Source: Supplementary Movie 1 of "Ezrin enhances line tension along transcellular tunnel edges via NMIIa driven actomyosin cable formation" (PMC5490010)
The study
The authors use human umbilical vein endothelial cells (HUVECs) treated with exoC3, a bacterial toxin that inhibits RhoA signalling. They study transendothelial cell macroapertures (TEMs), which are tunnels passing through a single cell from top to bottom, and ask what controls their size. Other experiments in the paper use fluorescent actin, laser cutting, electron microscopy and a physical model.

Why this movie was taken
It is part of the basic description of TEM behaviour in toxin-treated cells, without gene knockdown or laser cutting. HUVECs were treated for 24 h with exoC3 at 100 μg/ml and filmed live by phase contrast. There is a single greyscale panel, with no fluorescent marker, so grey levels reflect optical differences in the cells and not any particular protein. One frame was taken per minute; the file has 21 frames. No clock or scale bar is visible in the first and last frames, and no scale is given.

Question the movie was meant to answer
How do TEMs in toxin-treated cells behave over time, in number, position, size and shape?

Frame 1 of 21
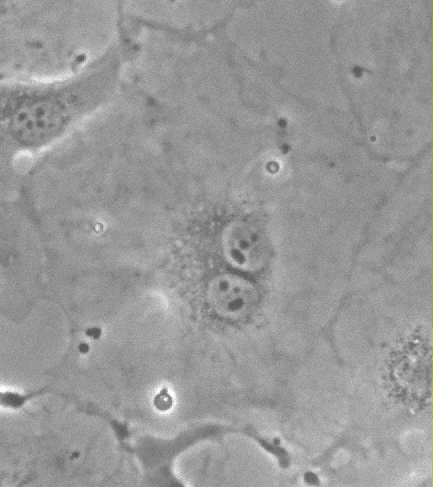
These human umbilical vein endothelial cells normally form a thin sheet lining a vessel, holding their thickness and shape through a balance of membrane tension, adhesion and actomyosin contractility. RhoA sustains that contractility through ROCK, myosin II and stress fibres. ExoC3 ADP-ribosylates RhoA and blocks its signalling; in earlier work, cells treated this way lose stress fibres, spread and thin until upper and lower membranes can meet and fuse, opening a tunnel through the cell, preferentially in the thin periphery [PMC10959525]. Such tunnels tend to widen as tension pulls on their rim, then stop and close, and the movie asks how often, where and how far this happens.

After 24 h in toxin, the central cell is extremely spread: its organelles crowd around two nuclei with prominent nucleoli, while the surrounding cytoplasm is so thin that it gives almost no phase contrast. The paired nuclei probably reflect failed cytokinesis, which also needs RhoA, although some cultured endothelial cells are binucleate anyway. Beside the lower nucleus, a bright crescent borders an even, pale area of cytoplasm; it could be the steep rim of a tunnel that is open or closing. Smooth, rounded clearings, including a lobed one toward the cell's edge and smaller ones elsewhere in the sheet, are further candidates. The large clearing framed by a thick, dark cell strip already holds faint streaks, so thin cytoplasm, perhaps a neighbour's, may cover it. Opening and closing within a cell would identify true tunnels.

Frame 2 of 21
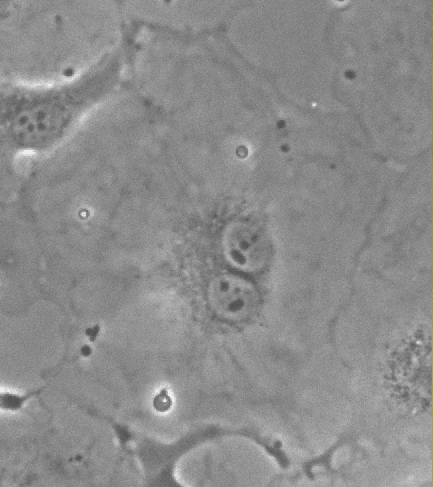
The binucleate cell is probably finishing the closure of a tunnel next to its lower nucleus. The bright crescent there loses much of its contrast within a minute, leaving an even pale area with no sharp edge, as expected if thin membrane has filled a hole and its steep rim has flattened. The opening itself was not seen, so this remains an inference. The paired nuclei, their nucleoli and the surrounding organelles barely move, so the organelle-poor cytoplasm is the mobile part of the sheet.

Near the lower right-hand cell margin, a small pale spot is now a larger, smooth oval bordered by a darker, branching cytoplasmic strand. Its rounded outline suggests membrane tension pulling on a rim, and the dark border probably marks cytoplasm gathered there. A nearby round clearing has become hard to make out, so it may be closing, although a slight focus change could also weaken its outline.

The lobed clearing at the left persists, with a fainter edge, and the large one at the bottom keeps nearly the same size, with faint streaks still inside it.

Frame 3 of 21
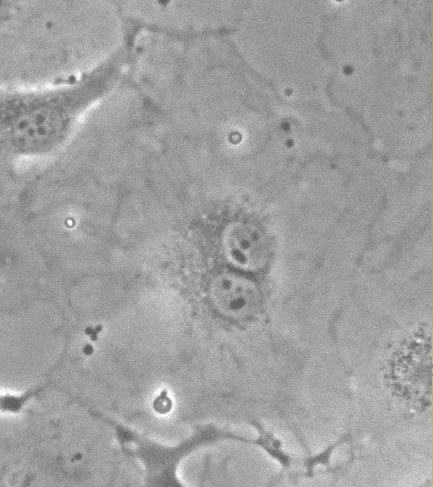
The thin cytoplasm keeps remodelling around the steady paired nuclei, mostly at cell margins. Along the lower edge of the elongated cell at upper left, a small rounded pale patch has broadened sideways in one minute, while that cell's nucleus continues a slow drift toward the patch. The elongated cell may be spreading a flat lamella there, or the neighbouring thin cytoplasm may be pulling back; a thick cell edge also throws a phase halo, so this is not a convincing tunnel.

At the bottom, the large clearing keeps its smooth upper rim, and the faint streaks inside it remain. They were present from the start, so they do not show membrane entering now; they fit a thin cell layer already covering this area. The dark strip above it has grown a short spur beside a new pale area. The oval at lower right has narrowed and may have stopped widening or begun to fill.

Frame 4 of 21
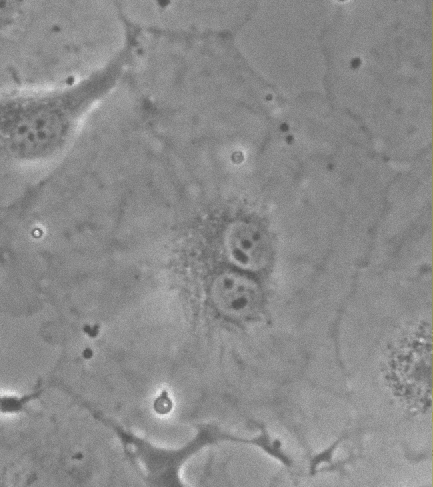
The elongated cell at upper left is probably moving, with a flat lamella spreading ahead of its nucleus. Last minute's compact pale patch under the nucleus has become a broader, smooth, featureless area that extends away from the cell body to a new, faintly darker oblique border. The nucleus has been drifting steadily toward that side, by about a quarter of its own length since the start, so body and pale zone advance together. RhoA inhibition weakens contractility but leaves Rac-driven protrusion possible. A tunnel, or an opening at the junction with the neighbour, could look similar in a single frame, but neither would explain the accompanying movement of the nucleus. A halo alone is unlikely, because the area has a border of its own well away from the thick cell edge.

Near the left side, the lobed clearing's upper outline has blurred and a small rounded projection sits at its edge, possibly the start of resealing. The large bottom clearing keeps its smooth rim and has not visibly filled.

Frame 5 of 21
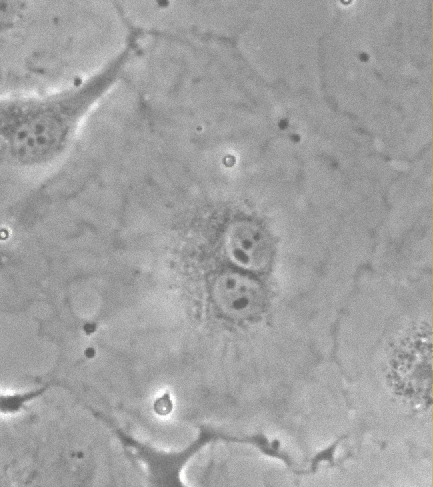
The binucleate cell's thin left periphery now probably opens a new tunnel. A smooth, round pale clearing with a fine darker outline has appeared between the organelle-rich centre and the lobed clearing, where earlier frames showed only a faint rounded pale patch. The cytoplasm there may already have been thinner before it gave way. Its position in organelle-poor cytoplasm, away from any thick cell edge, makes a halo unlikely and favours a hole through one cell. With contractility reduced, the upper and lower membranes there may have met and fused, and tension could then round out the opening in under a minute. A vacuole could look similar, so widening and closure remain the test. The neighbouring lobed clearing persists with a reshaped inner outline and has not sealed.

Beneath the elongated cell, the pale zone stays in front of the nucleus as the cell body edges forward, as a leading lamella would. At the lower margin, the separated dark strands now appear linked by a thin cytoplasmic bridge, while the large clearing keeps its rim.

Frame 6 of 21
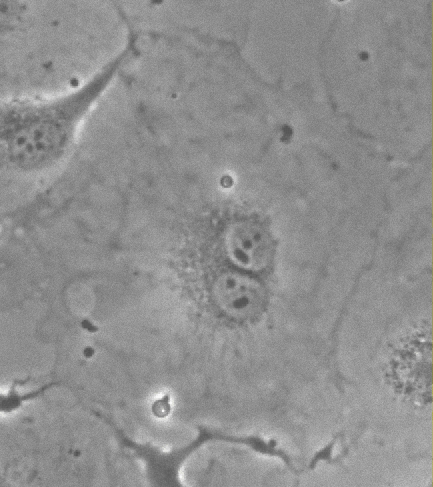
The new round opening in the binucleate cell's left periphery has stopped widening: it is still smooth and pale, and its width is unchanged or at most a tenth smaller. The dark arc of cytoplasm along its upper side, already faint a minute ago, is now stronger and reaches farther round the rim. If this is a tunnel, its expansion was over within about a minute. In other studies, rim actin and reduced membrane tension limit opening before lamellar membrane reseals the hole [PMC10959525]. The arc could be such gathered cytoplasm, though phase contrast cannot show actin. The neighbouring lobed clearing is losing its upper outline, consistent with thin membrane refilling that part.

The elongated cell's tail has thinned as its nucleus keeps moving away from the tail's anchored tip, and a small granule has appeared in the pale zone in front. This fits a migrating cell with a flat lamella. At the lower margin, the thin bridge still links the dark strands, and the large bottom clearing keeps its rim.

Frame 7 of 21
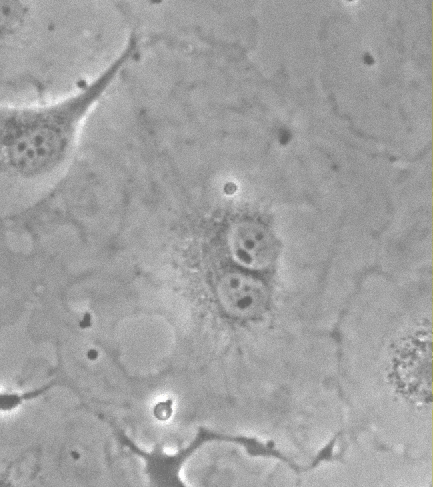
The binucleate cell closes one tunnel while opening a larger one close by. The round opening seen over the last two frames has shrunk to a small bright remnant beneath a dark arc, so it lasted only a few minutes; opening followed by closure inside one cell supports a true tunnel over an intercellular gap. Nearer the nuclei, a smooth, nearly circular clearing now spans rather more than the width of a nucleus. It lies in the pale area beside the lower nucleus where the bright crescent faded at the start. If that crescent was a closing rim, the cell has perforated again at or near a recently sealed place. Line tension along the rim and membrane tension pulling evenly on it probably round it out. Most of its widening happened between frames, so its speed is only a lower limit.

A small pale spot below the elongated cell has also broadened into a rounded patch, a possible further opening. The pale zone under that cell's nucleus has a sharp border that moves forward together with the nucleus, supporting a leading lamella. The large bottom clearing keeps its rim.

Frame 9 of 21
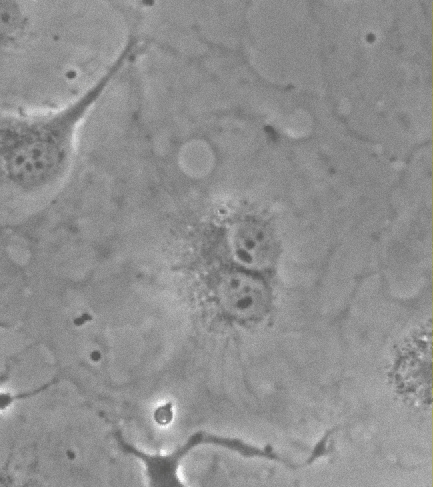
The binucleate cell now opens two more tunnels while the big one beside the lower nucleus fills. That tunnel first widened further, by about 40% in area in one minute, but its circle was already dented near its upper edge and dark patches lay inside it; a minute later most of its contrast had gone. Widening at one part of a rim can thus overlap with filling at another. The last remnant of the earlier tunnel next to it has also faded.

Above the nuclei, cytoplasm that was unbroken a minute earlier holds a sharp, nearly circular opening about three-quarters of a nucleus wide, so this widening took under a minute. Another opening, farther from the nuclei beside a dark granule, was a small spot one minute and about twice the area the next, which catches the widening itself. At the right of the field, a smooth rounded outline has appeared at a cell border and could be a lamella or a gap.

The cell is thus prone to perforation over much of its thin periphery. Closure may return some tension to the sheet and favour new openings elsewhere, but this timing alone cannot show that.

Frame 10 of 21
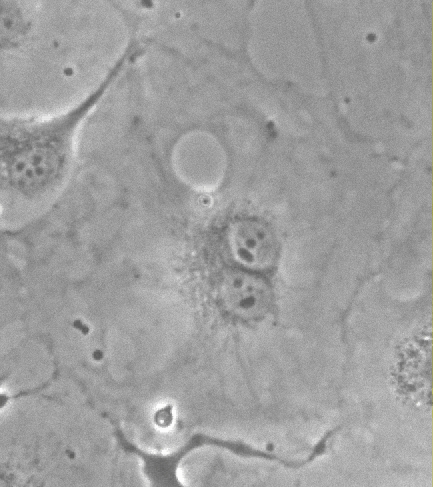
The binucleate cell keeps widening its tunnel above the nuclei, so opening can last beyond the first minute. The hole has grown roughly one and a half times in diameter, more than doubling in area, and its rim moved outward on every side. This fits membrane tension still exceeding the line tension that resists rim lengthening. The rim advanced farthest toward the nuclei and toward the granules and least on the far left, so the hole is now slightly elongated toward the organelle-rich centre. The thicker cytoplasm there has not stopped it; the bright glow at that end partly belongs to a particle lying on the cell surface.

The smaller opening beside the dark granule widened only briefly and has nearly vanished, consistent with rapid resealing. Two openings in the same thin sheet thus have different fates, perhaps because local thickness or rim actin differs, or because the larger hole relaxes tension around it.

The frame as a whole is brighter, which strengthens outlines elsewhere, so I do not count those as new tunnels.

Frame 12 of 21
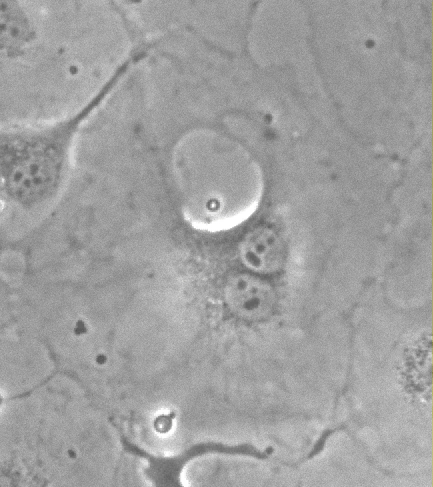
The binucleate cell widens its tunnel mainly into the organelle-rich centre, fast in the first minute and more slowly in the second. The hole about doubles in area and then gains roughly a quarter more, so rising rim resistance or falling membrane tension is probably bringing it toward its maximum size.

The rim hardly moves on the far side but sweeps toward the nuclei and the granules, past a particle that now lies within the opening. Displaced cytoplasm probably piles up into the steep, bright-haloed edge. Both nuclei shift away, and the upper one looks cut in on the side facing the hole, as if the retreating cytoplasm presses on it. A bright patch also appears along the opposite flank of the nuclei, where the crowded cell body may be steepening its other edge as it is pushed across.

On the far and left sides, the outline weakens and faint grey patches appear just inside it. These could be the first membrane extensions of closure, starting from the thin side, but the hole has not yet shrunk.

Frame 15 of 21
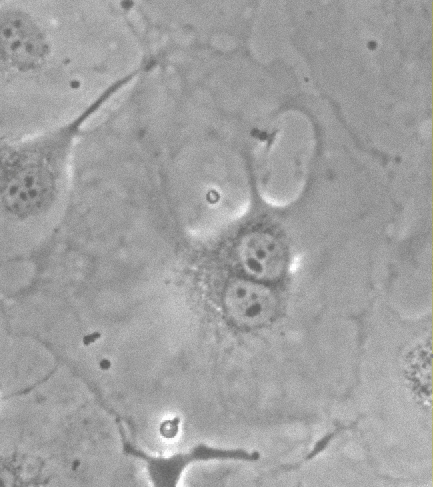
The binucleate cell begins closing its large tunnel while opening another beside it. The far and left rim fades first, even as the edge near the nuclei still pushes outward in a lobe for one more minute, bringing the hole to its greatest extent, about two nuclear widths; then that edge loses its crisp bright halo too. Closure thus looks like thin membrane spreading across the hole from its rim, not a ring tightening evenly. The upper nucleus regains its rounded outline, although both nuclei stay where they were pushed, and the bright patch on their opposite flank condenses into a compact spot. The cell body has therefore recovered its shape but not its place.

The new tunnel appears beside the dark granules, about three-quarters of a nucleus wide, roughly triples in area over the next minute, then slows and elongates. A dark spur holds its rim at the granules, probably a local attachment or thicker patch. A narrow cytoplasmic strip keeps the tunnels apart, perhaps stiffened by rim actin.

The small tunnel that resealed here minutes ago lay on the other side of the granules. The new one starts next to that place and spreads across it as it widens, possibly because fresh membrane there is thin. Returning tension could also contribute.

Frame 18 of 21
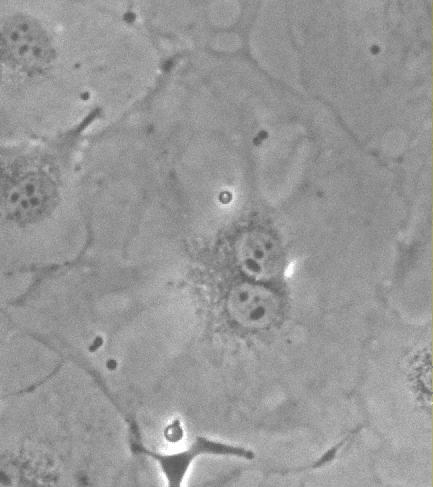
The binucleate cell reseals both tunnels over these three minutes, and no comparably large opening replaces them. The older tunnel's bright edge near the nuclei blurs in the first minute and is nearly gone after the second, while its interior comes to match the surrounding cytoplasm. In the other tunnel, grey patches enter first, then a dark curled ridge lies inside while only the end nearest the nuclei stays bright; finally just a faint outline remains. The ridge is probably a folded front of advancing membrane. In other HUVEC work the WAVE complex, an activator of branched actin assembly, gathers at closing tunnels, and closure depends on Arp2/3 [PMC8185649]; phase contrast cannot show this here. Because the original outlines persist at nearly full size, the holes are filled from their rims and not cinched shut, which suits cells with weakened contractility.

The elongated cell's tail retracts, mostly in the first minute, as though it lost an adhesion, and its nucleus now advances more slowly. Its pale flank has a faint border farther out, again favouring a spreading lamella. A small round clearing at the right cell border is only a candidate opening.

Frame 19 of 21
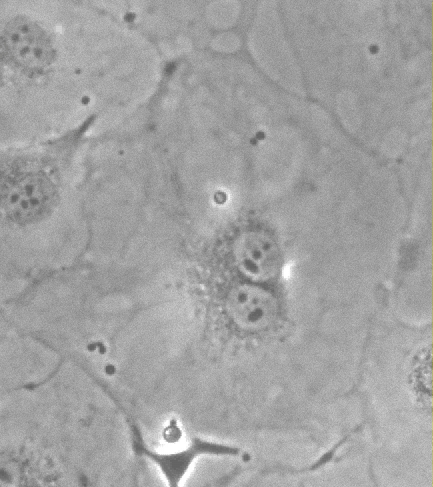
The binucleate cell is smoothing over the place where its second tunnel closed. The curled ridge and the bright end were already gone a minute ago; the remaining oval outline has weakened further beside the granules. The advancing membrane has probably spread and joined across the hole, leaving cover about as thin as the surrounding sheet. The older tunnel also persists only as a trace, and a similar low-contrast patch beside the lower nucleus overlaps the site of the first large tunnel. If these are scars, resealed cytoplasm takes longer to regain its earlier thickness than to cover the hole, which could help explain why openings cluster in the same places.

No large new opening appears in this cell. A small pale oval has become visible inside the neighbour at upper right, near the shared border; it may be a new tunnel, but its contrast is weak. At the bottom, one arm of the dark stalk has shortened, leaving a bead beyond its tip, consistent with retraction.

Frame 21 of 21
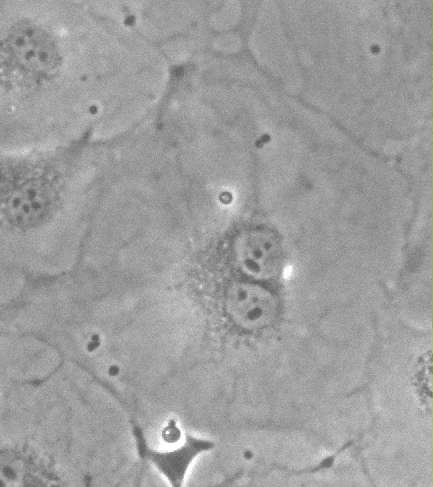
The binucleate cell ends the movie resealed: its second tunnel's outline has faded to little more than a faint line below the granules, near the strip that separated the two large holes. That scar is therefore temporary, probably because cytoplasm flows back and evens out the new cover. The broad pale patch beside the lower nucleus can still be made out, so recovery is uneven. No large opening replaces the tunnels, so this sheet alternates between perforating and intact states. At its left corner, the rounded wedge left from the old lobed clearing persists between dark border lines; it is more likely a neighbour's tip or a junctional space than a tunnel of this cell.

The neighbour at upper right loses its pale oval, which narrows and then vanishes, strengthening the case for a small, short-lived tunnel. At the top, a rounded clearing becomes a crescent in the last minute as a grey tongue enters from one side, consistent with membrane advancing across it.

The elongated cell's tail breaks up and then mostly flattens, and its body has nearly stopped. The dark stalk's arm shortens further, mainly in the first minute, leaving its bead behind. Both suggest local loss of adhesion, with some contractility remaining despite RhoA inhibition.

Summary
With RhoA signalling blocked for 24 h, these endothelial cells are spread into very thin sheets around thicker, organelle-rich centres. The binucleate cell's thin cytoplasm repeatedly opened and resealed. A fading bright crescent beside the lower nucleus at the start was probably the end of one closure. A round opening arose in the left periphery at about 4 min and was nearly gone by 6 min, when a larger one opened beside the lower nucleus and filled within about two minutes. A small opening beside the dark granules was present at 7–8 min and had nearly resealed by 9 min. Another, above the nuclei, appeared at 8 min and widened until about 12 min, pushing the nuclei aside. A last one opened near the granules at 12 min. Both large tunnels were faint outlines by 17 min, and the cell was essentially intact at 20 min. Meanwhile the elongated neighbour moved more than one nuclear length behind a flat lamella and lost its tail. Probably membrane tension drives widening, rising rim resistance and falling tension stop it, and actin-driven membrane refills the hole. Phase contrast shows the shapes and timing, not tension or actin.

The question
Partly answered. Tunnels are transient and asynchronous: the binucleate cell made at least five clear openings in 20 min, with no more than two large ones together (frame 15). They form in thin cytoplasm, sometimes close to the nuclei, at changing sites that can adjoin or overlap earlier ones (frames 1–8 and 9–15). They start round and widen within one to about four minutes, reaching from about half to roughly two nuclear widths; large ones become lobed or elongated (frames 8–15). They close by filling from the rim, sometimes while another part still widens (frames 8 and 13–18), lasting about two to eight minutes. One field, no scale and one-minute sampling prevent reliable rates, and clearings at cell borders remain ambiguous.

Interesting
Openings cluster. A tunnel forms where a crescent had faded beside the lower nucleus (frames 1–7), another starts next to a resealed one at the granules and spreads over its site (frames 9–15), and resealed sites keep faint outlines (frames 18–19). New cover may stay thin and vulnerable. Moderately sure of the overlap, unsure of the first closure and of the cause; mapping openings in many cells while measuring local thickness would test this.

The largest tunnel widens toward the organelle-rich centre. The upper nucleus is dented and rounds again, but both nuclei stay displaced, and a bright spot forms on their far flank and persists (frames 10–21). Displaced cytoplasm may press the cell body across. Sure of the displacement, moderately sure of the shape change; three-dimensional imaging of labelled nuclei and membrane would tell what the spot is.

A narrow cytoplasmic strip separates the two large tunnels without visibly breaking (frame 15), and a faint line remains near its position at the end (frame 21). Rim actin may stiffen it and prevent merging. Sure that it persists while both are open, speculative about actin; live actin imaging and laser cutting of the strip would test this.

